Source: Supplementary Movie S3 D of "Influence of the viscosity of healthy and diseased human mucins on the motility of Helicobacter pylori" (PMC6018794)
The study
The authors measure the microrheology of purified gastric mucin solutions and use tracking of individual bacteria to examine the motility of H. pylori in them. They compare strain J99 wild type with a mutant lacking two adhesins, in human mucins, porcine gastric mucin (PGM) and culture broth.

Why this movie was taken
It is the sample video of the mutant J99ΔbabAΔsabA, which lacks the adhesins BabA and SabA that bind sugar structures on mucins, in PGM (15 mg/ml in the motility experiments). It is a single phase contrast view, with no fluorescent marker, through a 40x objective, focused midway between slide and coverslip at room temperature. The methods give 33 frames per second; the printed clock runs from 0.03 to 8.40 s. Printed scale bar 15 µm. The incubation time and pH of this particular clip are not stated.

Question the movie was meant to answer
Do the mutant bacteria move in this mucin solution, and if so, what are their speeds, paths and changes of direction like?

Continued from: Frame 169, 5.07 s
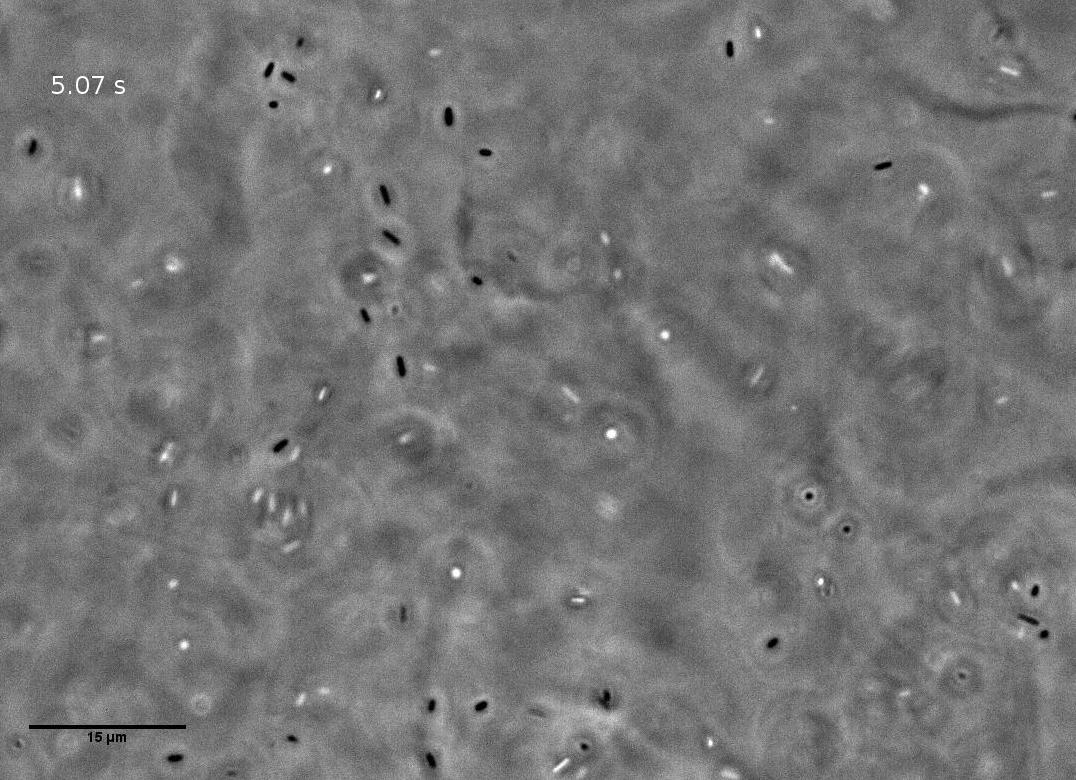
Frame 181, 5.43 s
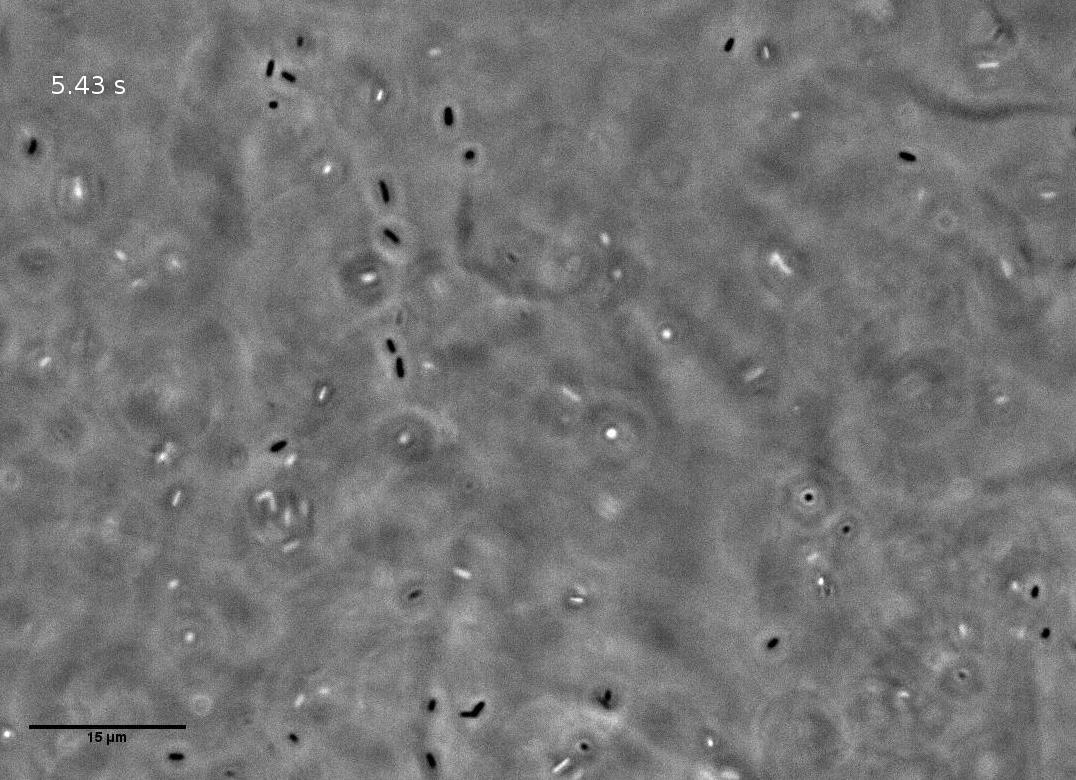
Asymmetric run-reversal swimming continues in two mutants, so their turnarounds are probably set by their motors. At upper right the repeated reverser runs almost 4 µm to the right at about 21 µm/s, then at about 5.25 s backs up 1.5 µm at 8-9 µm/s, tilting but not turning around. Left of centre, the dark rod that had run upward keeps backing down for nearly 4 µm at about 10-11 µm/s, which makes this a sustained retreat of over 7 µm in all, and reaches a rod that stays put. Retreat has been the slower phase in both, as expected if thrust differs when the bundle leads, though the flagella cannot be seen.

The cell at the foot of the dark strand confirms its release, covering about 5 µm down and to the right at 17 µm/s before fading out of focus. Near the bottom edge another swims 6 µm at 18 µm/s and overlaps a stationary cell without pausing, possibly at a different depth.

Hindered cells also persist: one rod swings about 35° and back without travelling.

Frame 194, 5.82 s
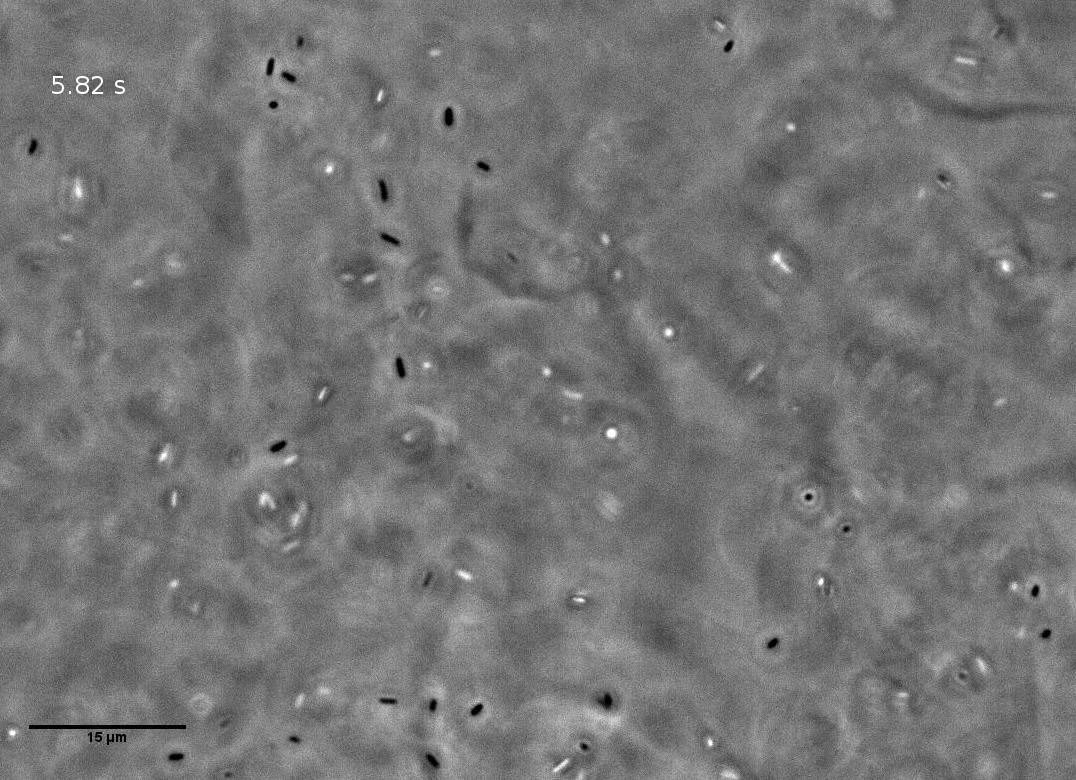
Close contact with another cell does not trap these mutants. Near the bottom edge, the swimmer that had overlapped one stationary rod keeps going left at about 20 µm/s for nearly 8 µm and passes straight over a second rod, while both neighbours stay put. Either it swims at a different depth or any contact is too weak to hold it.

Left of centre, the backing rod merges with the stationary rod it had reached for about 0.15 s, then a cell emerges back up at about 27 µm/s and fades. This is probably the same mutant switching again to its fast phase after a retreat at 10-11 µm/s, though the overlap leaves identity slightly uncertain.

At upper right, the repeated reverser backs up another 0.5 µm, then from about 5.5 s runs over 4 µm right and down, reaching about 19 µm/s before it slows, shortens and dims, probably tilting out of the plane.

Beside the strand's upper end, the dot-like cell tips into the plane but creeps only about 4 µm/s, so it still seems hindered.

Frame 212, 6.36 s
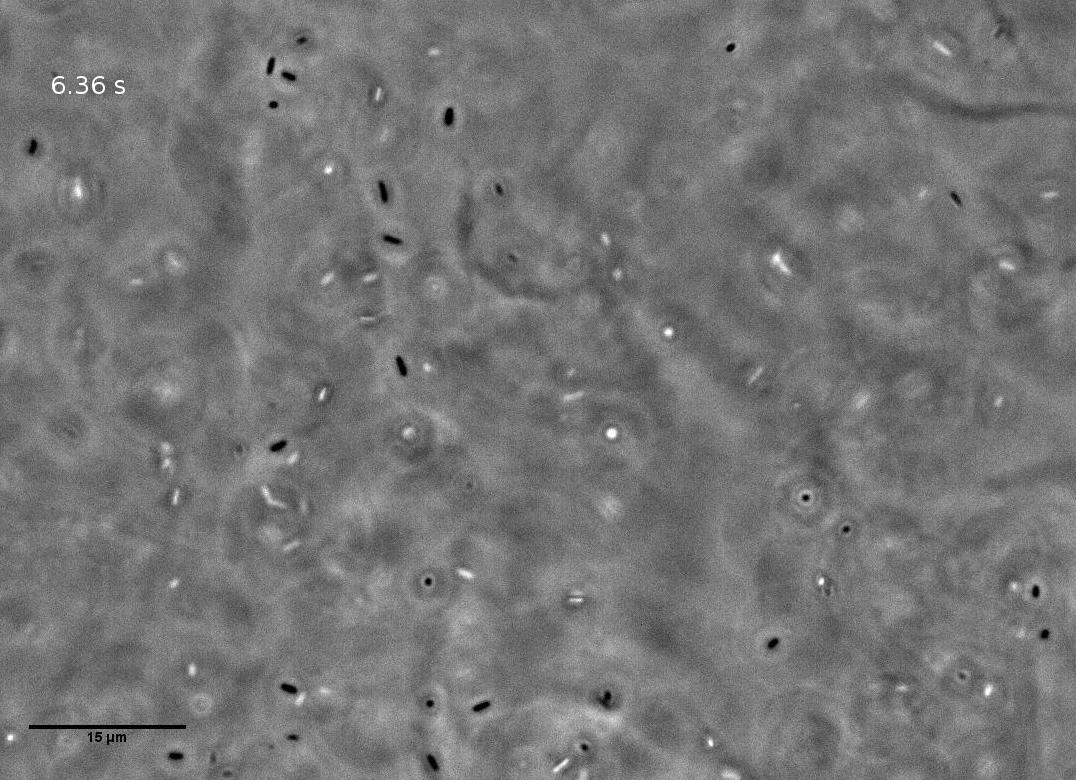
Run-reverse swimming continues in the mutant at upper right, and its switching still looks intrinsic. It tips back into focus, then creeps backward about 1.4 µm over 0.36 s, only about 4 µm/s. At about 6.2 s it changes direction and runs over 3 µm right and down at 18-20 µm/s, swinging steeper as it goes. The same slow-retreat, fast-run asymmetry recurs, probably because backward thrust is weaker or drag is greater, although local mucin resistance could add to the slowing. Right of centre, a fast swimmer also stops at about 5.9 s and turns back for about 6 µm at only about 12 µm/s, a probable reversal seen faintly out of focus.

Near the bottom edge, the swimmer that passed two stationary cells covers another 9.5 µm leftward without stopping, easing from about 19 to 16 µm/s, so reversal rates differ widely between cells. A third leaves through the top edge at about 20 µm/s, past a neighbour that stays put.

The cell at the strand's upper end swings steeper and moves about 5 µm/s beside it, still slow. Below centre, a tilted rod turns end-on without travelling, so hindered or stalled cells persist.

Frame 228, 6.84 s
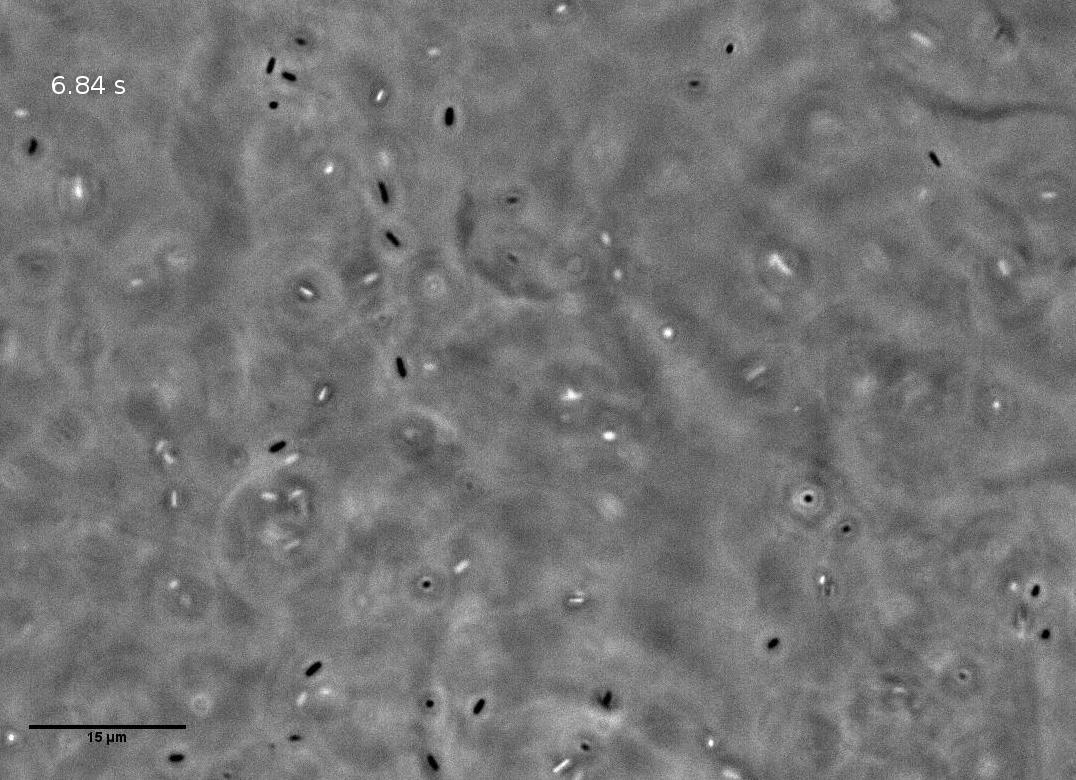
The long leftward swimmer near the bottom finally reverses, so even a cell that ran without a break for over 1.5 s switches. It moves about 1 µm further left, then by about 6.5 s changes direction and covers 4 µm right and up at only about 10 µm/s, having run at 16-19 µm/s; its body axis swings along the new path but does not turn around.

At upper right, the repeated reverser now sustains its slow phase, so its retreats need not be just brief recoils. It stays almost still until about 6.45 s, then backs up and to the left for about 4 µm at roughly 10 µm/s, its longest retreat so far. Its body steepens briefly and swings back. A steady pace at about half its forward speed fits motors continuing to drive in the reversed sense.

Another cell rises into focus near the top, heading left at about 9 µm/s. The cell beside the strand's upper end and a rod near the bottom mainly pivot, so hindrance persists.

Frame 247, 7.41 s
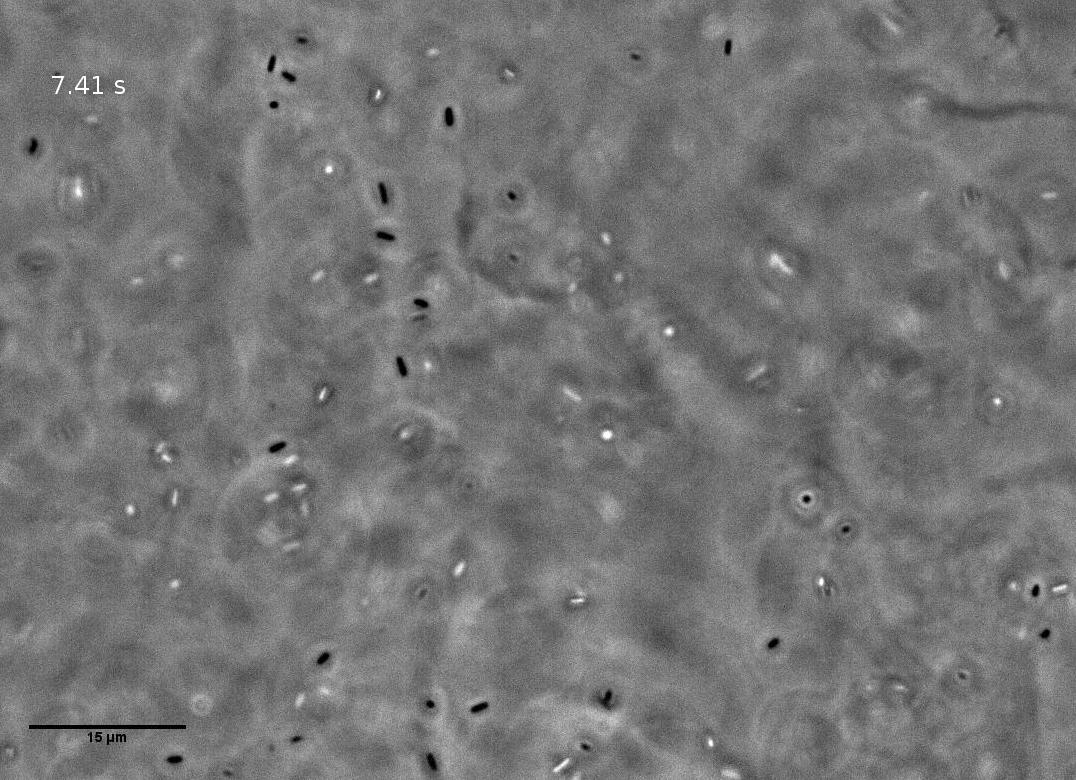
Motor switching with unequal speeds in the two directions recurs in several mutants, so it is a general property of these swimmers. Near the bottom left, the rod extends its slow run up and to the right at about 8 µm/s, slows by 7.2 s, then retraces almost 2 µm, reaching roughly 17 µm/s. Its slow phase was therefore probably flagella-first backing between two fast forward runs. The upper-right reverser creeps back about 1 µm, pauses until about 7.0 s, then runs right and down at about 20 µm/s before slowing and tilting out of focus.

Right of centre, an apparently single bright cell resolves into two: one swims about 10 µm upward at roughly 20 µm/s while the other stays put, so overlap did not hold it. Left of the dark strand, a mutant that had been drifting left at about 12 µm/s stops, turns back and crosses over 10 µm to the right at about 27 µm/s. It is probably the same rod that reversed there earlier, though it faded near another faint cell. Two dark rods, one beside the strand and one near the bottom, swing steeply without travelling, still hindered or stalled.

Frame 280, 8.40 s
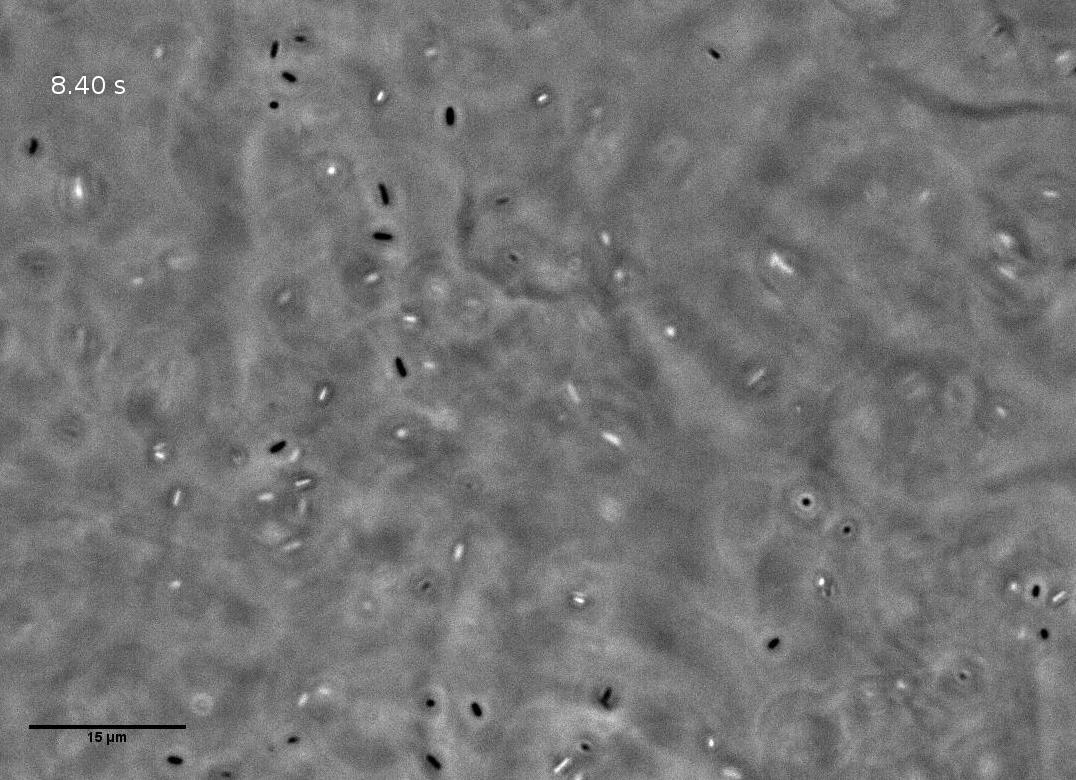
Run-reverse swimming with unequal speeds continues to the end in these mutants, so it does not depend on BabA or SabA. Left of the strand, the fast dark rod swims about 4 µm further to the right at roughly 23 µm/s, stops and reorients by 7.74 s, then backs up along nearly the same line for over 5 µm at only about 8 µm/s. It turns bright as it retreats, so it is also changing depth. At upper right, the repeated reverser backs up under 2 µm, runs about 4 µm at 16 µm/s, then pauses.

Near the bottom left, another reverser keeps running down and left at about 16 µm/s, slows and fades from focus. Near the top, one cell runs about 4 µm, then nearly halts.

Hindrance and release both persist. The dot-like cell below centre, nearly in place since about 3.1 s, tips into the plane, swings, then from about 8.1 s swims 3 µm upward at about 10 µm/s, so its motors still worked. A rod near the top rotates steeply while shifting under 2 µm. The two adhesins are therefore not needed for cells to stall, though only a wild-type comparison could show how much they add.

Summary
Each *H. pylori* cell is a rod known from other work to be pushed by rotary flagellar motors at one pole; reversing them backs it up. Here the ΔbabAΔsabA mutant swam in mucin that was fluid enough locally for motors to carry cells through. From the first second, some cells ran in different directions at about 8-25 µm/s past fixed strands and stationary neighbours, so flow did not carry them. Reversals without the body turning around began at about 0.7 s and 1.3 s and recurred to the end, usually with one direction near 20-25 µm/s and the other near 7-12 µm/s. One mutant at upper right switched repeatedly from 3.8 s; one left of centre broke free at 4.2 s, ran at about 25 µm/s and backed at 10-11 µm/s from 4.7 s; a long runner near the bottom reversed at 6.5 s. Many cells held station from 0.03 to 8.40 s, some pivoting, so mesh confinement, other surface contacts or inactive motors probably hold them without these two adhesins.

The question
Yes, a minority of the mutants swim in this mucin, roughly one in eight of the objects that could be followed. Runs are mostly 7-27 µm/s in the focal plane, with slower phases near 4-12 µm/s. Paths range from nearly straight to strongly curved (0.03-1.95 s), with halts and pivots. Direction changes include near-retracing reversals, seen best at upper right (0.7 s, 3.6-8.4 s), left of centre (4.7-8.4 s) and near the bottom left (6.4-7.4 s). The movie answers clearly that they move, but only partly for speeds and turns: many cells left focus, and overlaps blurred some identities. A similar share moves in the companion wild-type clip in PGM, which gives no sign that the adhesins decide who swims, but one clip of each cannot settle it, nor separate trapped from non-motile cells.

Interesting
1. Running and backing differ about twofold in speed in at least four cells. In other work *H. pylori* is about 1.5 times faster with its flagella trailing (PMC7834020), so the slow phase is probably flagella-first. I am confident of the pattern, less so of its cause or whether mucin enlarges it. Fluorescent flagella and the same strain in broth would test it.

2. Some stationary cells suddenly swim, such as the rod left of centre at 4.2-4.7 s and one below centre at 8.1 s. Their motors may work while mucin holds the body, as in acid PGM gels where stuck cells still rotate (PMC10673263), or may pause. I am confident of the change, not the mechanism. Filming flagellar rotation beside tracer beads, in mucin of different pH and concentration, would separate these.

3. In the upper-left group, one rod advances nearly 3 µm in uneven steps, mostly after 3.6 s and fastest near 7.2-7.8 s, while one neighbour shifts about 1 µm and two hardly move. This could be weak propulsion through a tight mesh or local mucin relaxation. I am confident of the displacement but unsure of the cause. Motor-paralysed mutants and longer tracking would test it.

